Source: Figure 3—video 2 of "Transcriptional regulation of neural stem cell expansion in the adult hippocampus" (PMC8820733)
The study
The authors ask what the transcription factor Klf9 does in radial-glial neural stem cells (RGLs) of the adult mouse dentate gyrus, including how these cells behave and divide in the living animal.

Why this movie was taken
It is a narrated example of following the same cells across days. Gli1-CreERT2:Ai14 mice, through a window over hippocampal CA1, were imaged by two-photon microscopy under isoflurane. One tamoxifen dose sparsely labels Gli1+ RGLs and their progeny with tdTomato, apparently shown here as dark on a light ground. Astrocytes are occasionally labelled too. Whether this mouse is Klf9+/+ or Klf9f/f is not stated. Single view; stacks were projected for analysis. Sessions were daily to 6 days after tamoxifen, then about every 3 days. The printed clock runs from Day 3 to Day 48, presumably days after tamoxifen. Scale bar 50 µm. Arrows mark cells picked out by the authors.

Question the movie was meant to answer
What do individual labelled cells do over the weeks, and if any new cells appear, what shape do they have and where do they go?

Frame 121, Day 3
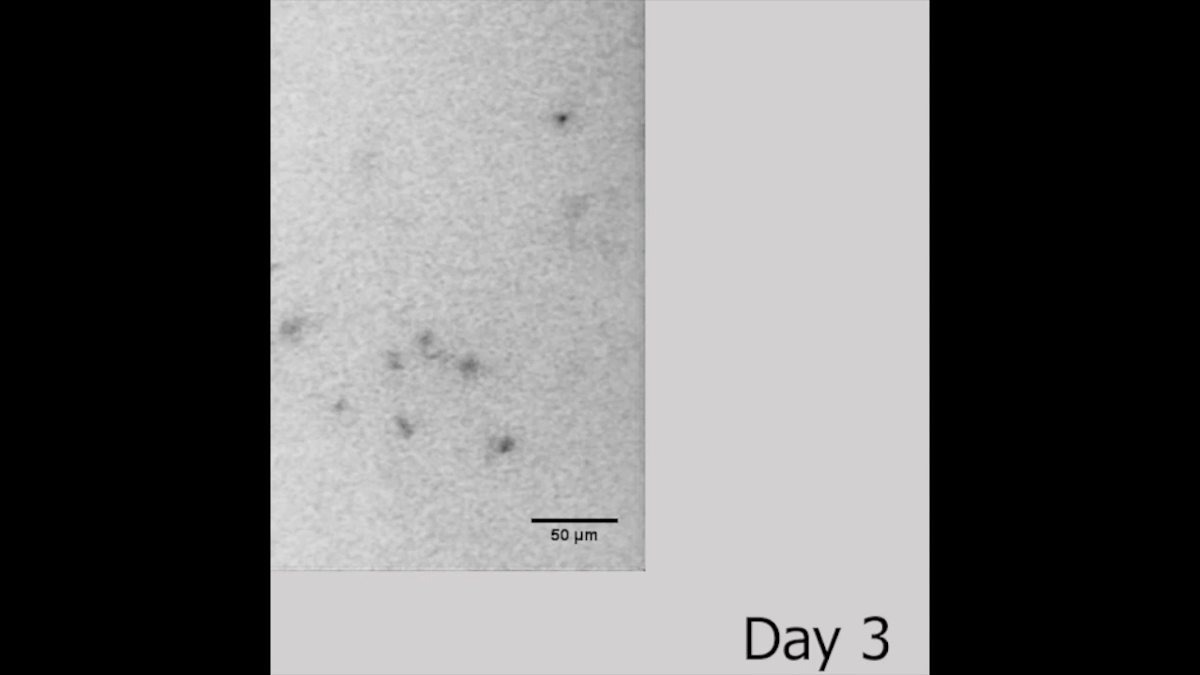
Adult-born neurons in the mouse dentate gyrus arise from radial-glial neural stem cells, whose somata sit in the subgranular zone and send a radial process through the granule cell layer to branch in the molecular layer. Other work shows that most of these cells are quiescent at any time. An activated one can divide symmetrically into two stem cells, or asymmetrically to give an astrocyte or a neuronal progenitor whose progeny may amplify, die or mature into granule neurons. The opening title presents this field as an example of symmetric division, so the authors had already judged its outcome. Klf9 is a transcription factor suspected of influencing that choice, although this animal's genotype is unknown. Tamoxifen lets CreERT2 enter the nucleus of Gli1+ cells and permanently switch on tdTomato, which their descendants inherit, so new labelled cells near a founder can suggest lineage.

At Day 3 labelling is sparse: fewer than ten clear cells, most in a loose group and one well apart. Their compact, roughly 10 µm signals fit somata, and radial processes pointing toward the objective would be seen nearly end-on. The weak signal probably reflects tdTomato still accumulating after recombination, though depth also dims it. A thin extension links the area between two neighbours, but its owner is unclear. Shape alone cannot yet separate stem cells from astrocytes, and no division can be inferred from one time point.

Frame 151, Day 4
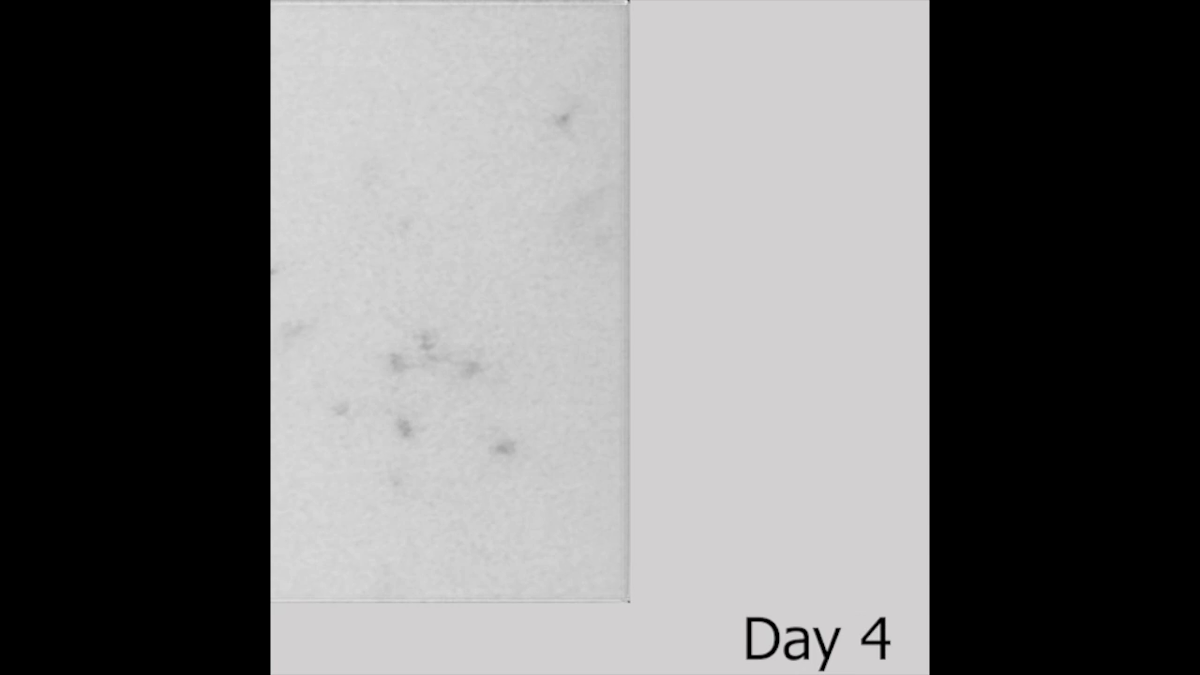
The labelled cells stay put over this day. All the clear somata from Day 3 are found again in the same arrangement, with relative shifts of no more than about 4 µm that realignment could explain. Such stability fits radial glia anchored in the subgranular zone, most of which other work shows to be quiescent, but stationary astrocytes would look the same. None of these cells has clearly become a pair. The uppermost cell of the central trio looks slightly split, but a process beside its soma would give the same appearance.

Fine processes among this trio are easier to follow, and one now seems to reach toward the left-hand cell; tdTomato filling thin branches, or cleaner imaging, could explain this. Two very faint spots also appear, one about 30 µm from the nearest clear soma and well above the background noise. They are more likely late reporter accumulation or a different sampled depth than newborn cells. The paler somata need not mean tdTomato loss, since overall contrast also fell.

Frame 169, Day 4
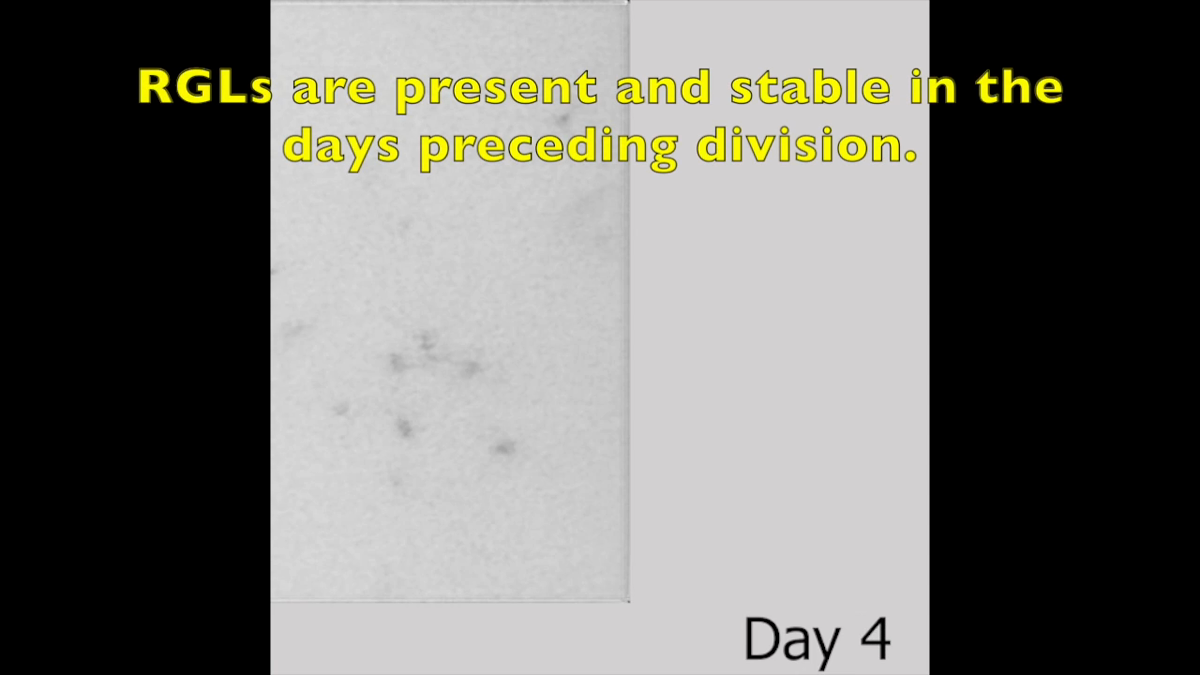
No biological time passes here: this is the same Day 4 session held on screen, and every labelled cell is unchanged. What is new is the authors' statement that the RGLs are present and stable in the days before division. It identifies at least some of these cells as radial glia, presumably from the full stacks and their later behaviour, since these somata alone do not show it, and it says a division will follow.

The baseline matters because a founder already seen as a single cell makes a later neighbour easier to attribute to division than to late tdTomato accumulation. So far that stability rests on two sessions one day apart. Staying in place also need not mean deep quiescence: a stem cell could already be leaving G0 and preparing to replicate its DNA without moving, and a cytoplasmic reporter like tdTomato would not reveal it.

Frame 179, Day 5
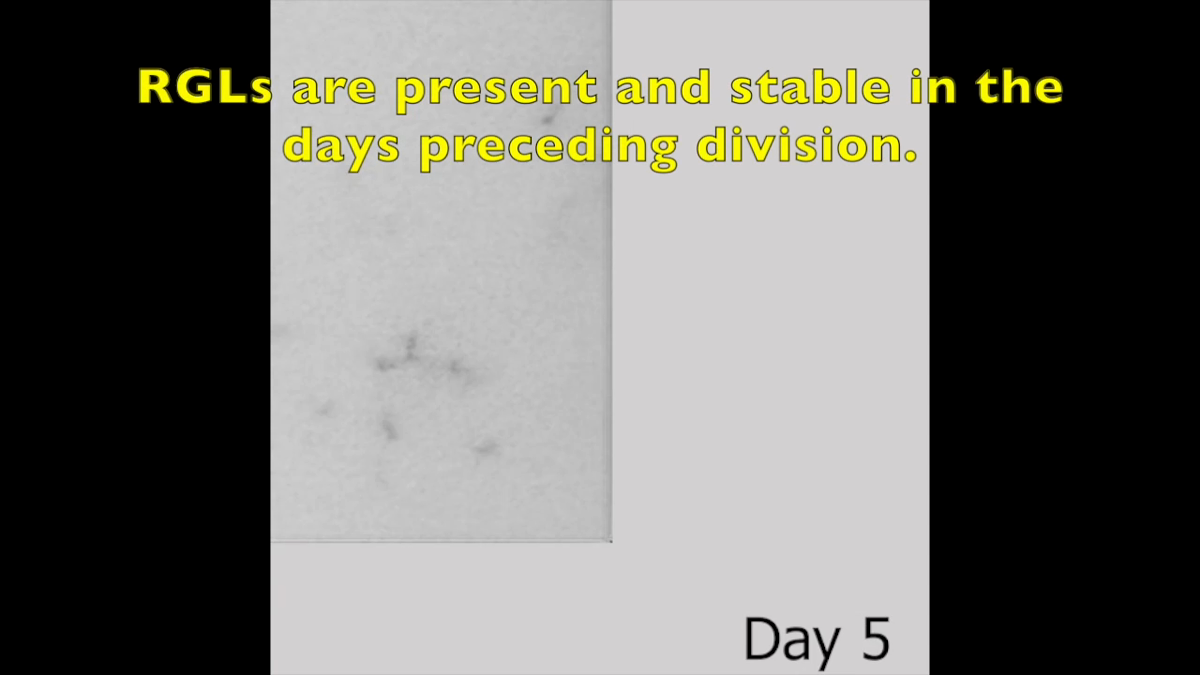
The labelled cells, among them the authors' radial glia, hold their places for a second day, and none has clearly divided. The trio, the three somata beside it and the distant upper cell keep the same spacing to within a few micrometres once the common shift of the field is removed. The baseline now covers three daily sessions. That fits cells anchored in the subgranular zone, though a cell could be in G1 or S phase without this showing.

The upper cell of the trio still looks two-lobed, now as a short column reaching toward its left-hand neighbour. No second soma has separated, which favours a process beside the soma over a division. Its earlier link toward the right-hand cell is harder to trace, while that cell has a diffuse fringe on its far side. Several somata look drawn out or blurred, so tilt, depth or brain motion could explain these changes as well as remodelling.

Of the two very faint Day 4 spots, the one about 30 µm below the nearest clear soma is still detectable in exactly the same place, though weaker relative to its neighbours. It is therefore probably a real labelled cell near the edge of the sampled depth rather than noise, and its weakening gives no support to steady tdTomato accumulation.

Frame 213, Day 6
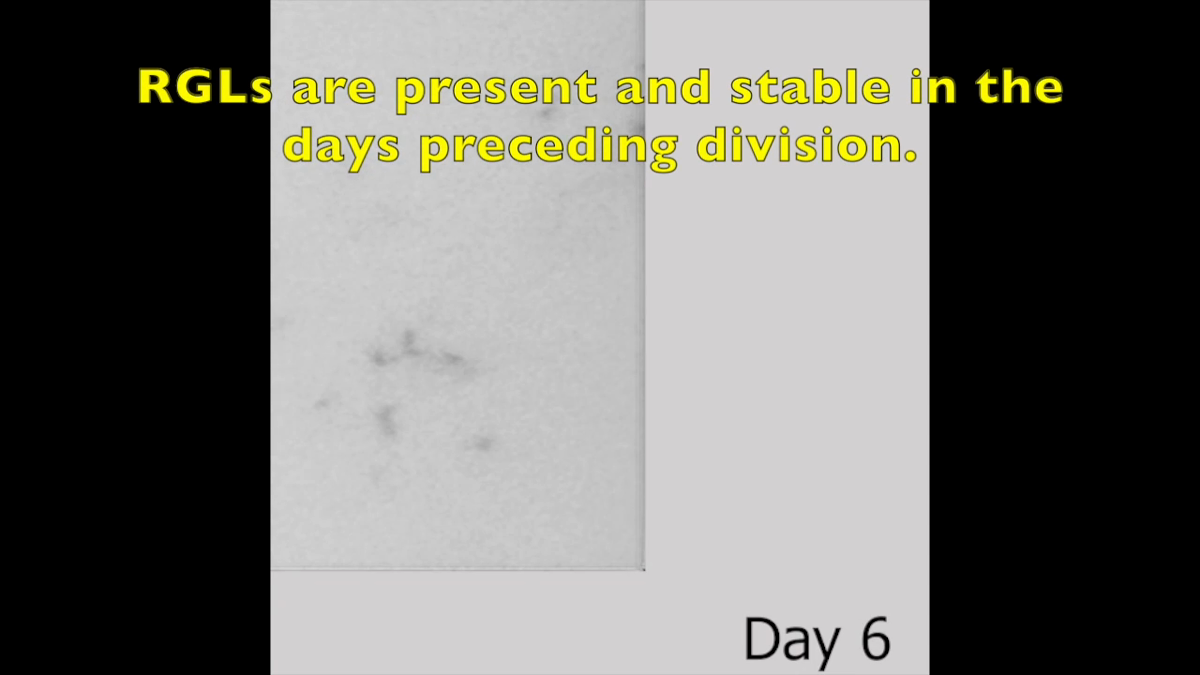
The labelled cells stay anchored for a third day, and every clear soma of Day 5 is found again with nearly the same spacing. The single-cell baseline now covers Days 3 to 6. No soma has clearly become two, so if any cell has entered the cycle, it has not yet left a separate daughter. The faint spot below the group is also there again in its Day 4 place, which supports a dim, stationary cell.

The cell just below the trio changes most: its signal is broader and longer, with a second lobe on the side facing the trio and its brightest point about 5 µm closer to it. A soma enlarging before mitosis, a daughter lying against it, or a tilted process could each look like this. I favour a process or a changed viewing angle, because neighbouring outlines also changed: the lower right-hand cell looks rounder, and the trio's right-hand cell more drawn out. The link between that cell and the upper one is traceable again, so its fading on Day 5 was probably not retraction.

A dark spot beyond the distant upper cell lies in tissue newly included in the field, so it is not evidence of a birth.

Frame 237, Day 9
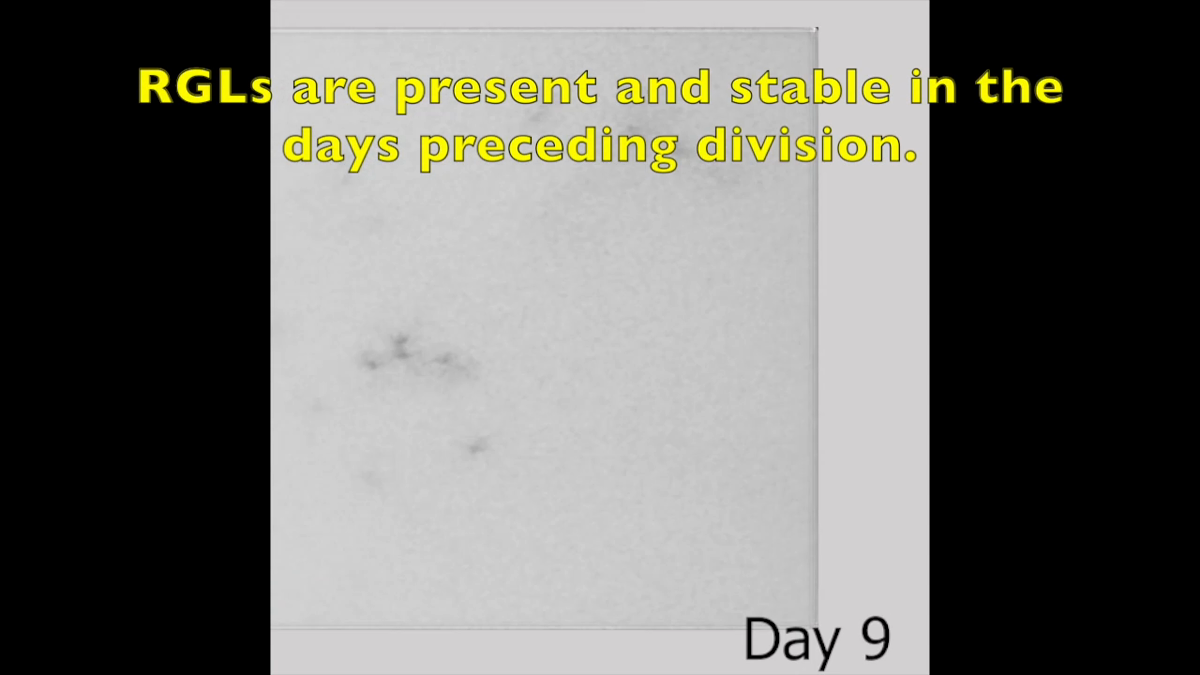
The trio and the lower right-hand cell remain anchored, keeping nearly the same spacing over this three-day gap, which extends their stable period to Day 9. The trio's upper cell is darker and still two-lobed. Because this shape has persisted since Day 5 without two somata separating, a process beside the soma remains likelier than a division.

The exception is the cell just below the trio, the one that broadened on Day 6: its signal is no longer detectable at its expected place. It may have died and been cleared by microglia, which can happen within days, or moved away. It may also have left the sampled depth, since the isolated left-hand cell has also faded almost to background. The faint spot lower down is not the same cell relocated, because it has been in the same place since Day 4, when both were visible together. A return of the lost cell in later sessions would argue against death.

Dark patches at the far upper right lie mostly in newly included tissue, so they are not evidence of births.

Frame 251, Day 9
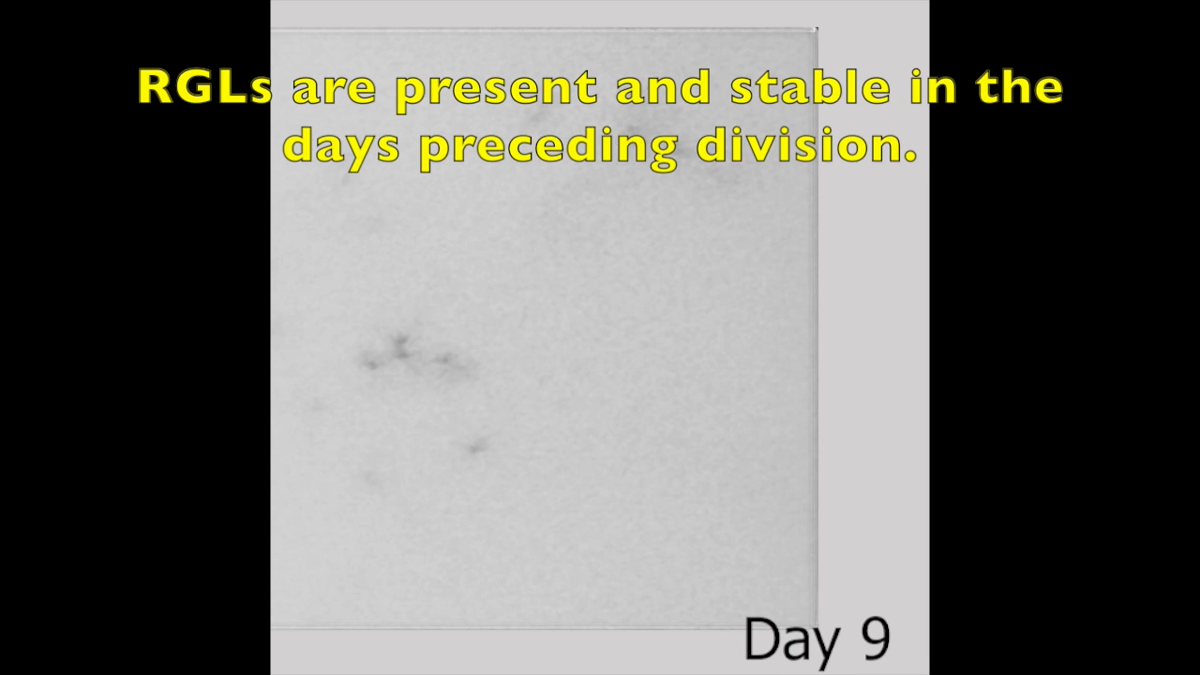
No biological time passes here: the same Day 9 session stays on screen, and the trio and the lower right-hand cell are unchanged. The cell just below the trio is still undetectable, but this is not a second, independent observation, so death, movement and a change in sampled depth all remain open.

The "stable" statement now has to span a three-day gap, which makes it weaker than the daily sessions did. In other work, dividing dentate progenitors complete a cycle in roughly a day, and many newborn cells die within their first days. A founder could therefore have divided after Day 6 and lost a daughter before Day 9 while looking unchanged. For the trio, whatever these cells are, no division is probably the simpler reading, but these frames show only that the cells are still in place.

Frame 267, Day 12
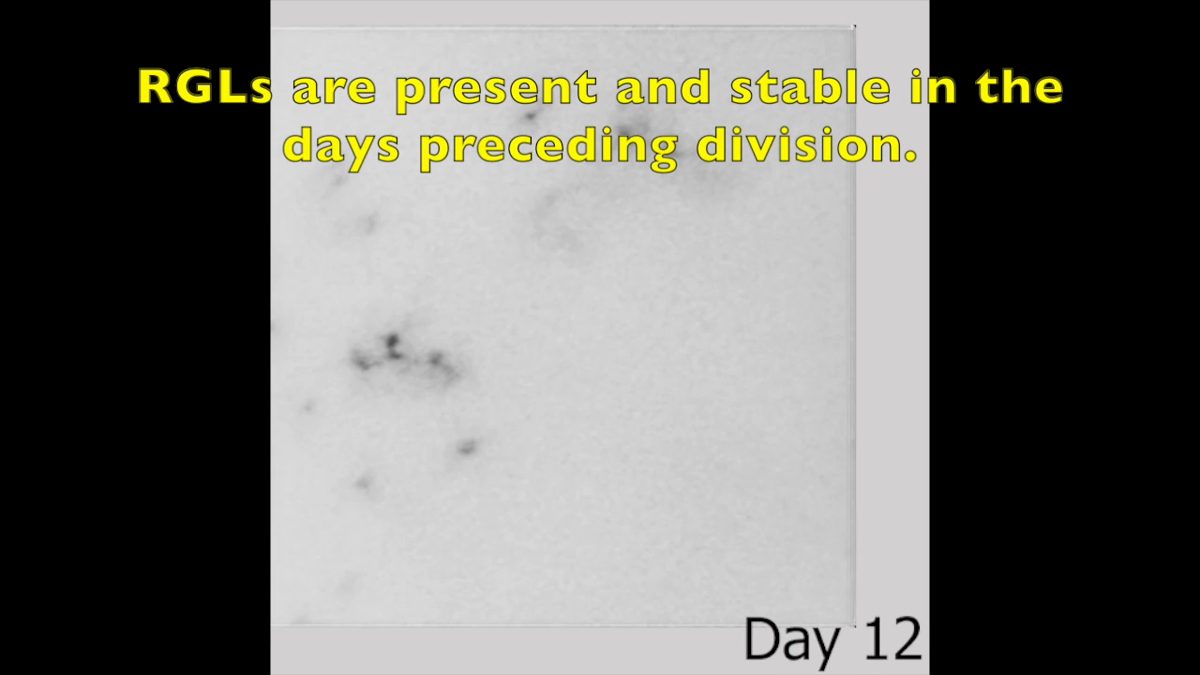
The trio and the lower right-hand cell remain anchored at Day 12, with spacing unchanged to within a few micrometres after the field's common shift. The isolated left-hand cell, the lower cell and the distant upper cell are clear again in their old places, so their Day 9 fading was probably depth or image quality rather than decline. The lower cell is now a distinct soma exactly where only a faint spot had been since Day 4.

The cell just below the trio has not returned, although its neighbours are now sharper. That strengthens the case for real loss, by death and clearance or by migration, but depth is still not excluded.

The trio's upper cell now resolves into a rounder body with a second, smaller one touching it. This makes a recent division or two apposed somata more plausible than I allowed. Better contrast could sharpen the same old shape, however, and the authors still label this as before division. The right-hand cell's longer lower fringe is equally ambiguous.

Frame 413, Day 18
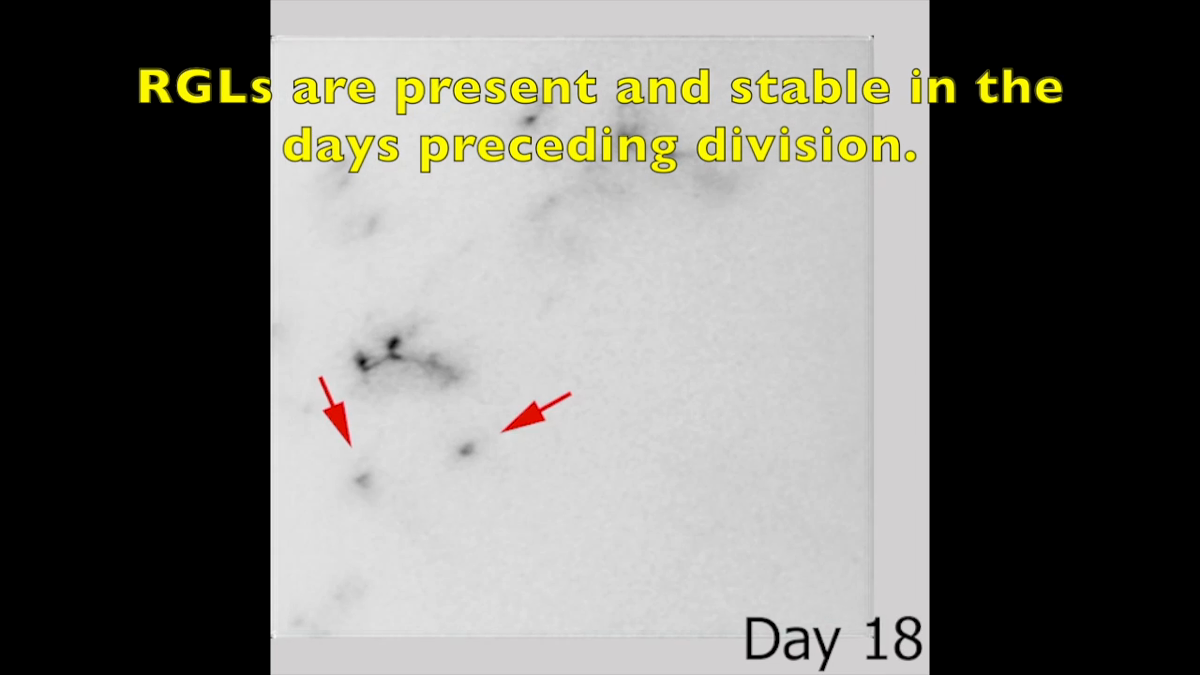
The two cells the authors now mark, the lower cell and the lower right-hand cell, stay single and anchored through Days 15 and 18, so they are presumably the radial glia expected to divide. Each remains one compact soma in its old place, with no labelled neighbour, which makes a later neighbour easier to trace to them. They may be quiescent or already cycling; tdTomato cannot tell.

The arrows leave out the trio, so those cells may not be among the radial glia the authors mean. Their signal strengthens by Day 18, and the upper cell's smaller lobe now runs into processes reaching toward both neighbours. This favours a branch point over the recent division I entertained at Day 12. The right-hand cell has become a diffuse tuft without a sharp soma. Astrocytes or overlapping processes are both possible, as is tilt.

The cell just below the trio is still missing two sessions later, so lasting loss from this place is likelier, though its fate is unknown.

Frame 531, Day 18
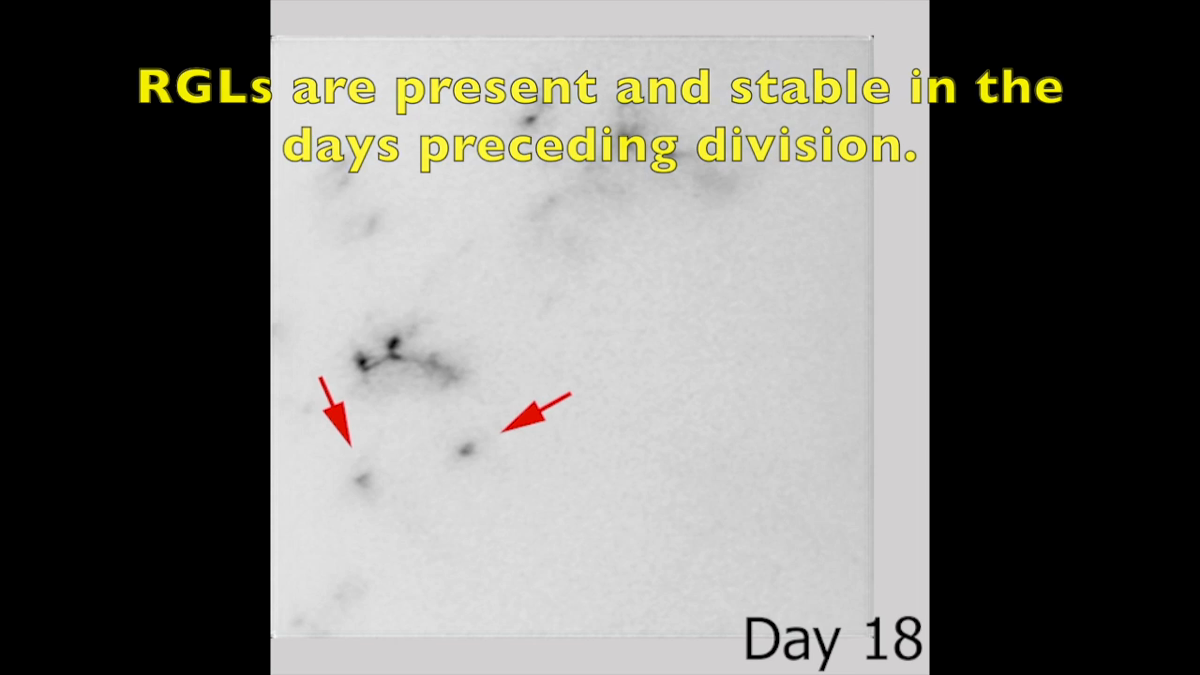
No biological time passes here: the same Day 18 session stays on screen, and the two marked radial glia and the trio are unchanged, so this is not fresh evidence of stability.

What has built up by Day 18 is a baseline of about two weeks in which neither marked cell moved. It is firmer for the lower right-hand cell, clear since Day 3; the lower cell was only a faint spot in the same place from Day 4 and a distinct soma from Day 12. In other intravital work in young adult mice, only about two in five Gli1-targeted stem cells became active and most stayed quiescent [PMC10154232], so a delay this long is not unusual. The wait also helps with lineage. Tamoxifen is normally cleared within days and tdTomato should have largely accumulated by now, so a new labelled soma beside either cell would more likely be a daughter than a late-labelled neighbour. A migrating labelled cell, or one at a newly sampled depth, would still have to be excluded.

